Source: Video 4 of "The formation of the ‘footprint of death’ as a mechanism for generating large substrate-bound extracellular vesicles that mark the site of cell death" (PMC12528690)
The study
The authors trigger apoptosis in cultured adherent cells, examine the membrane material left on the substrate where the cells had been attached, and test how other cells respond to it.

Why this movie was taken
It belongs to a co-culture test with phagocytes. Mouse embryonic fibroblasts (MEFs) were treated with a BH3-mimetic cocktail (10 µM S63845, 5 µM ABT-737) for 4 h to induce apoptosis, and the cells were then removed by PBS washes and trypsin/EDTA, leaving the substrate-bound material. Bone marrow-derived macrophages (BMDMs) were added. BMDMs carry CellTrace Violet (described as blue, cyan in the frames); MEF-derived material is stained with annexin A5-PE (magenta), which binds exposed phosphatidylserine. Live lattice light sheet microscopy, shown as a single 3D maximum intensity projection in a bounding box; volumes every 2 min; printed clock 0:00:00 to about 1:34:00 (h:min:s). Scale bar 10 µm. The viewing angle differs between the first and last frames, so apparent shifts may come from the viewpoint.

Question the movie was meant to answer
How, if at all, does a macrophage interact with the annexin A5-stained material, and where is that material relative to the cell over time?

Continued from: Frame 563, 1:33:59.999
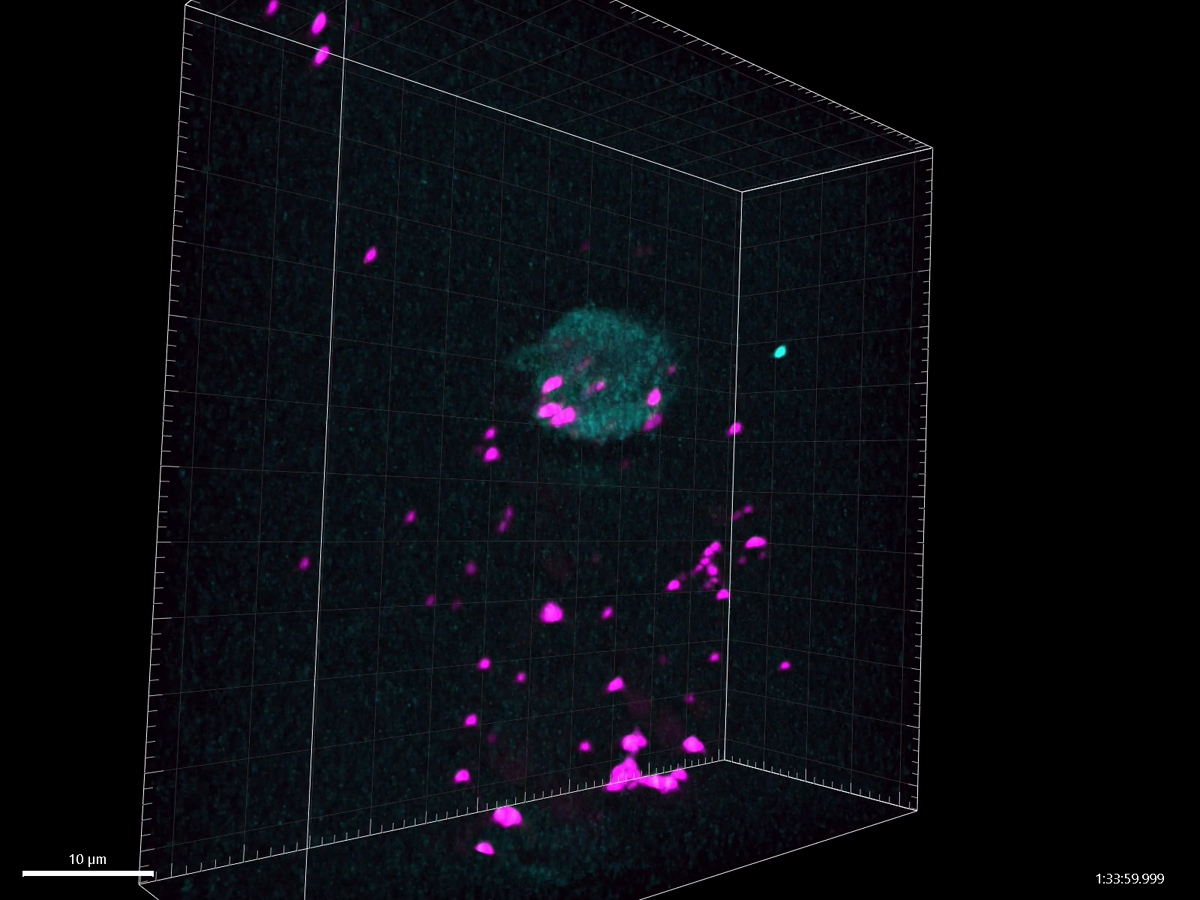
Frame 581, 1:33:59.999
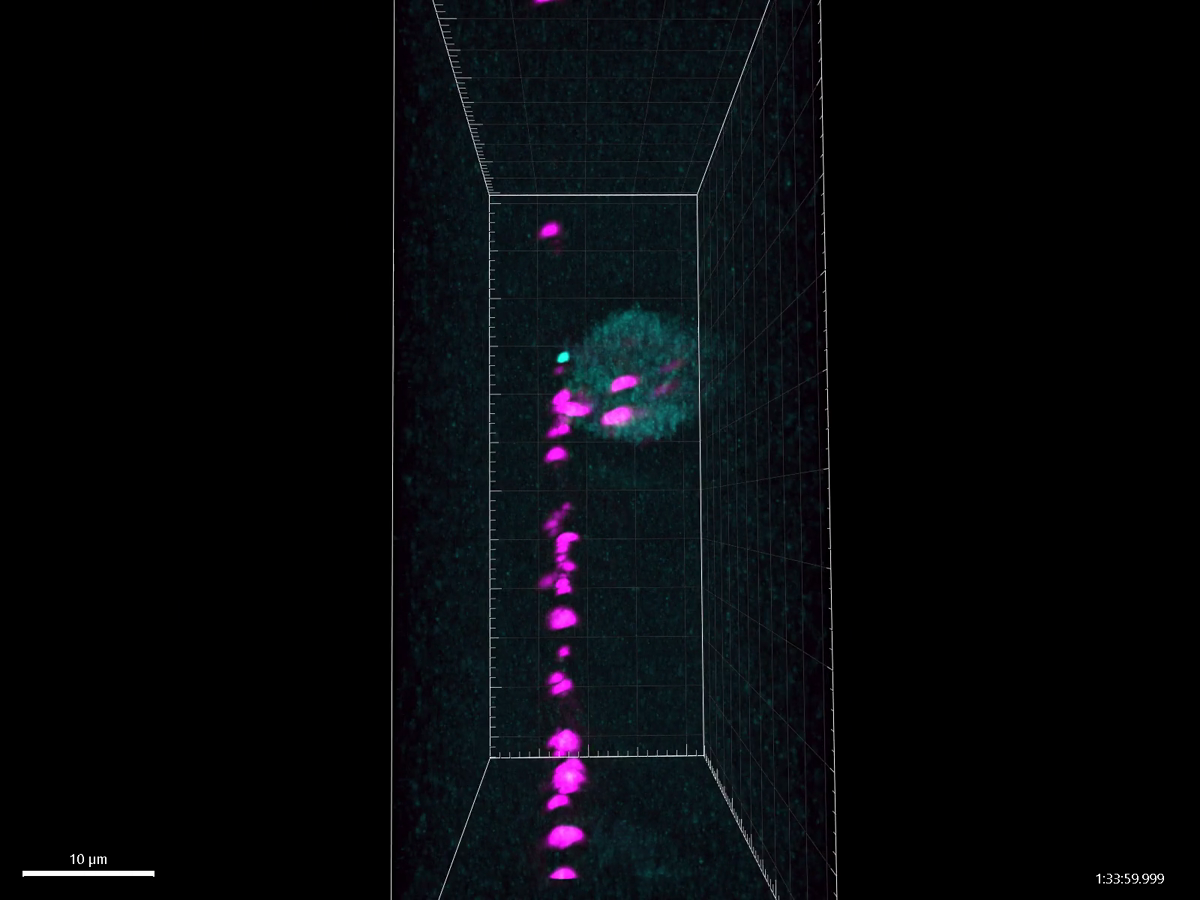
The macrophage holds two large pieces of fibroblast membrane within its body, while another remains at its base. The clock is still stopped at 1:34, and the turning view reaches edge-on again, where the remnants collapse into a thin sheet with the rounded cell standing out to one side. Two bright annexin A5-positive bodies lie about 4–5 µm above the sheet and two fainter ones about 8 µm up. They stay within the cell's outline throughout the turn, so chance overlap with drifting fragments is now unlikely. Phagosomes are the best explanation, although deep folds still open to the medium are possible.

The third piece, considered possible incomplete uptake, keeps its place at the cell's basal margin and juts 1–2 µm from the sheet into the base, as expected for membrane that is gripped or only partly lifted. The remnant pair that had come to overlap the cell swings across it and into the sheet, so it is still on the substrate. The CellTrace-bright body crosses the cell's outline but ends at substrate level, so it is separate.

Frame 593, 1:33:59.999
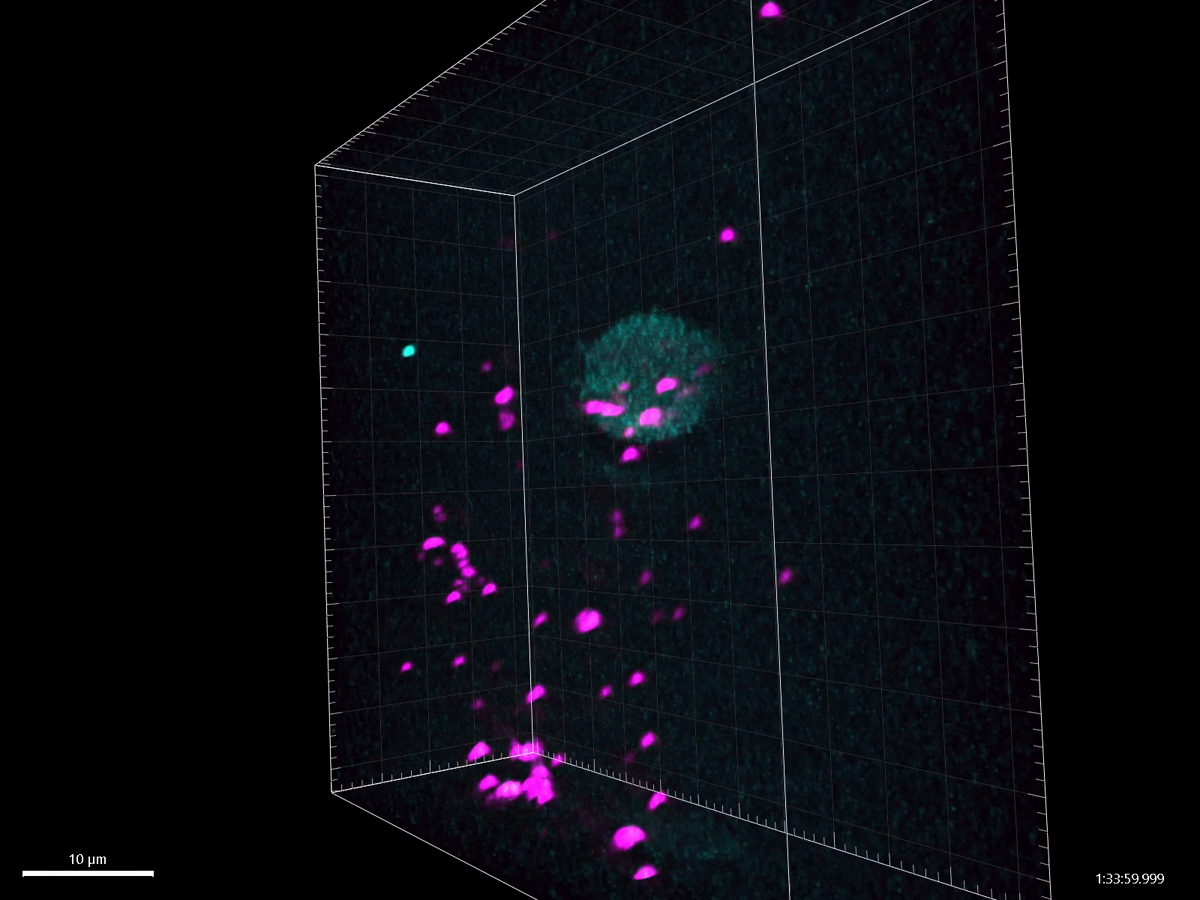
The macrophage has not moved or taken up anything more: the clock is still stopped at 1:34 while the viewpoint turns from edge-on to oblique. Its cargo is now supported by a further angle. The two bright annexin A5-positive bodies stay well within the cell's outline, while remnants stacked with them edge-on fan out by several micrometres along the substrate. That fits bodies lying within the cell's volume, probably in phagosomes, although the cell membrane itself is not labelled, so open folds remain possible. A small punctum also comes clear of the bright bodies and stays over the middle of the cell. It matches the one seen near the cell's centre face-on, so it is probably cargo, about 4 µm above the sheet.

The piece jutting into the cell's base now appears as an elongated pair of joined bodies just inside the margin. It probably lies under the cell, at its basal surface, as expected for membrane still being peeled up or gripped. A small spot newly overlapping the cell's lower margin is probably a substrate remnant.

The CellTrace-bright fragment is now over 15 µm away. The beaded array remains intact, so removal is local.

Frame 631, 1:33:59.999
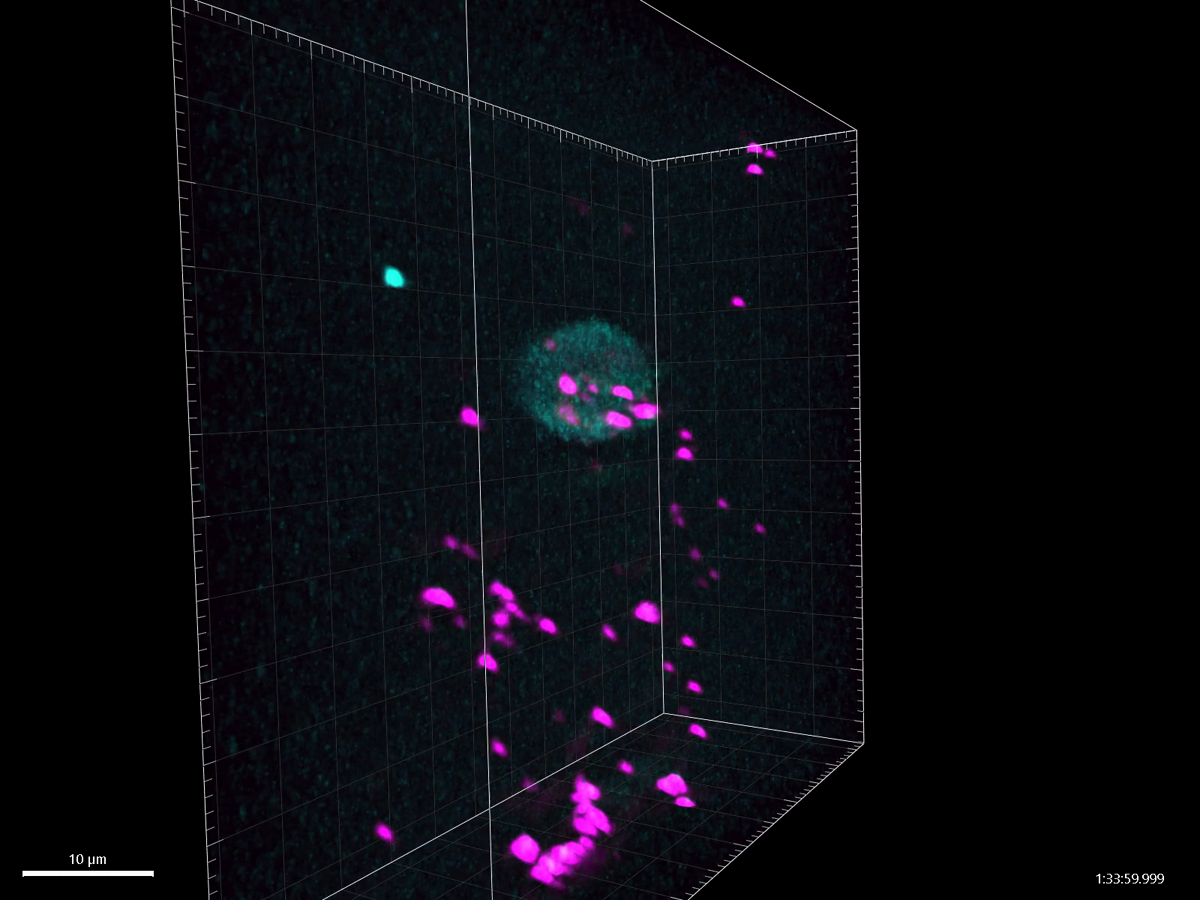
The macrophage and its cargo are unchanged: the clock is still at 1:34 while the view swings from one oblique angle through face-on to the other. This turn is a good depth test. Substrate-bound remnants beside the cell slide about 9 µm across its outline, but the two bright annexin A5-positive bodies shift only about 1.5–2.5 µm, so they sit at mid-cell depth. That strengthens the case for phagosomes, although without a membrane label or a test for surface access, sealed compartments cannot be told from deep folds.

The elongated pair of bodies crosses from one cell margin to the other, shifting almost as far as the substrate remnants. It is therefore basal, probably still gripped or only slightly lifted. The small spot at the lower margin moves clear of the cell, confirming that it is a remnant. Conversely, a remnant pair from outside now overlaps the cell and falsely resembles cargo.

The branched, beaded array persists away from the macrophage, so clearance remains partial and local.

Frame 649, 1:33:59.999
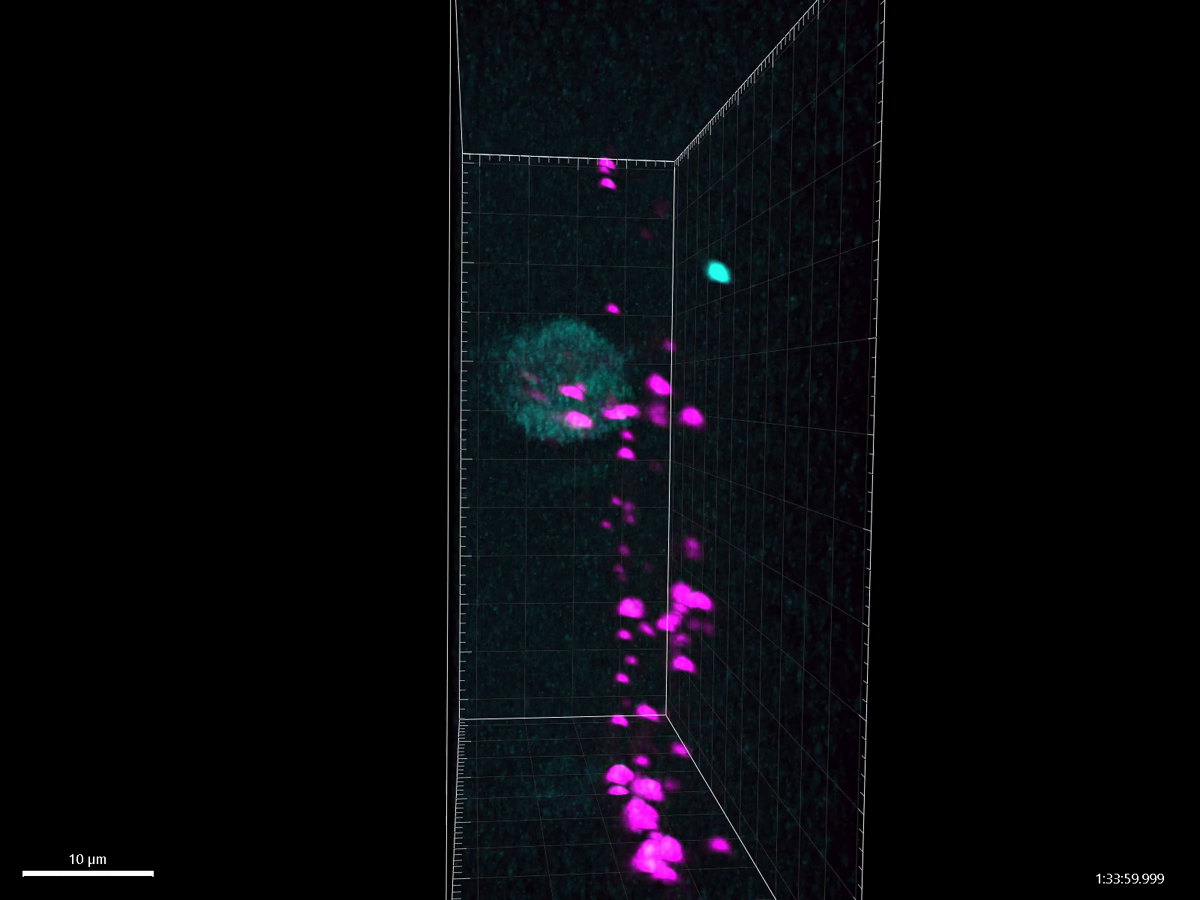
The macrophage has neither moved nor taken up more, because the clock is still stopped at 1:34 while the viewpoint passes through edge-on to the other side. This turn adds what a single edge-on view lacks: it shows which bodies share the cell's position along the substrate as well as its height. The two bright annexin A5-positive bodies stand about 4 µm above the remnant sheet at edge-on and stay within the cell's outline on both sides of it, as do the two fainter, higher ones. They therefore lie within the cell's volume, most simply in phagosomes at different depths, though deep open folds are not excluded.

The remnant pair that falsely resembled cargo swings clear by about 9 µm relative to the cell, confirming the last note. The elongated pair stays at the cell's basal margin, bridging the sheet and the cell body, so it is probably gripped or partly lifted. The CellTrace-bright fragment crosses at substrate level, separate from the macrophage.

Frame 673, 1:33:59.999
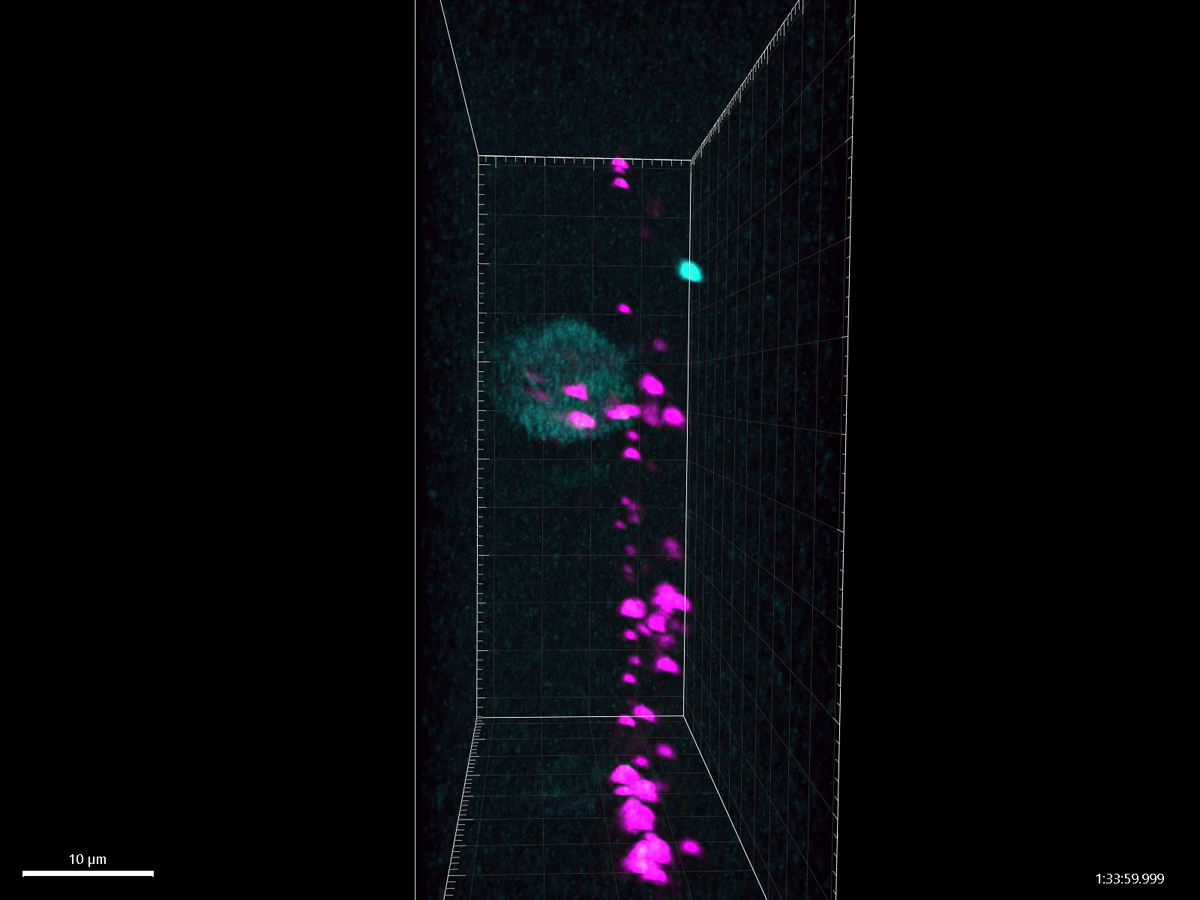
The macrophage has neither moved nor taken up more: the clock is still stopped at 1:34, and the viewpoint swings slightly one way, then back toward edge-on. The two bright annexin A5-positive bodies stay about 4 µm above the remnant sheet and the fainter pair about 7 µm up. All four keep their places in the cell to within about 0.5 µm, while substrate remnants farther along the line of sight shift up to 1.4 µm toward it. This small turn agrees with cargo inside the cell's volume, probably in phagosomes, but adds no test of whether they are sealed.

The elongated pair still reaches from the sheet about 2 µm into the cell's base and barely shifts against the cell or the nearest puncta. It is probably gripped or partly lifted, although poorer axial resolution could stretch it in this direction.

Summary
The macrophage contacts phosphatidylserine-exposing fibroblast membrane as it moves over it in short bursts, grips pieces at its base, pulls them off the substrate and carries them away. At 0:00 the edge-on view shows the remnants as a thin sheet, with a tall, rounded, ruffled macrophage touching it. From 2 min a small annexin A5-positive piece rides on the cell's margin, about 4–5 µm up. At 28–30 min the cell jumps 6–7 µm and the first large piece leaves its site; two neighbouring puncta follow in a second jump at 52–54 min. The large piece stretches and thins meanwhile. The cell reaches a beaded cluster at about 1:05, is lifting it by 1:10–1:14 and has removed it from its site by 1:22. It then tears about half of another punctum away by 1:30. At 1:34 two bright bodies sit 4–5 µm above the sheet and two fainter ones 7–8 µm up. In the first, longer pass, it shifted another cluster by about 1:45 and carried cargo out of view at about 2:25. Many remnants never moved. Actin probably drives the pulling, and phosphatidylserine recognition is probable, but neither was tested here.

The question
The macrophage contacts the stained material, detaches some of it, and carries it within its cell volume. The movie answers this clearly for location and removal, but only partly for engulfment. At 0:00, the edge-on frame places nearly all overlapping material at the cell's base. The frames around 1:10–1:22 show upward pulling. At 1:34 the full turn shows two bright bodies inside the outline from every angle, their centres never closer than about 1.2 µm to it, while substrate remnants slide across. A smaller punctum lies only about 2 µm from the cell's centre and is the best single case for internalisation. Phagosomes are the best explanation, but no membrane label or surface-access test excludes deep open folds. Another piece still bridges the sheet and the cell's base. The movie follows mainly one macrophage and has no phosphatidylserine-blocking control; annexin A5 is itself a partial blocker, since masking dying thymocytes with it lowers their uptake by bone marrow-derived macrophages (PMC6396166).

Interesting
1. The macrophage leaves some remnants it crosses, takes others, and removes only part of one. Residual integrin adhesion may set which pieces come loose; contact time, ligand density or masking by bound annexin A5 could matter instead. The selectivity is clear, the cause a guess. Vary substrate adhesiveness, label integrins, and compare a non-blocking membrane dye with MFG-E8 D89E.

2. Between 31 and 56 min the first cargo thins and several smaller bodies appear. Part of this is probably fragmentation, by phagosome fission or tearing of surface-held membrane, but two puncta picked up at 52–54 min add to the count. I am moderately confident of the fragmentation. Image a macrophage plasma-membrane marker, LAMP1 and a pH sensor on the cargo.

3. Surviving remnants become rounder and more compact away from the macrophage. One cluster loses about a third of its projected area before the macrophage reaches it, while a neighbouring punctum keeps its size. In Supplementary Video 2, with no phagocyte seen, substrate-bound strands left by dying cells also bead and round up over about two hours, so neither uptake nor later removal of the cells seems needed. Membrane tension, swelling or loss of adhesion could drive it. I am fairly sure of the rounding, unsure of the cause. Vary osmolarity and substrate adhesion with an independent membrane dye.

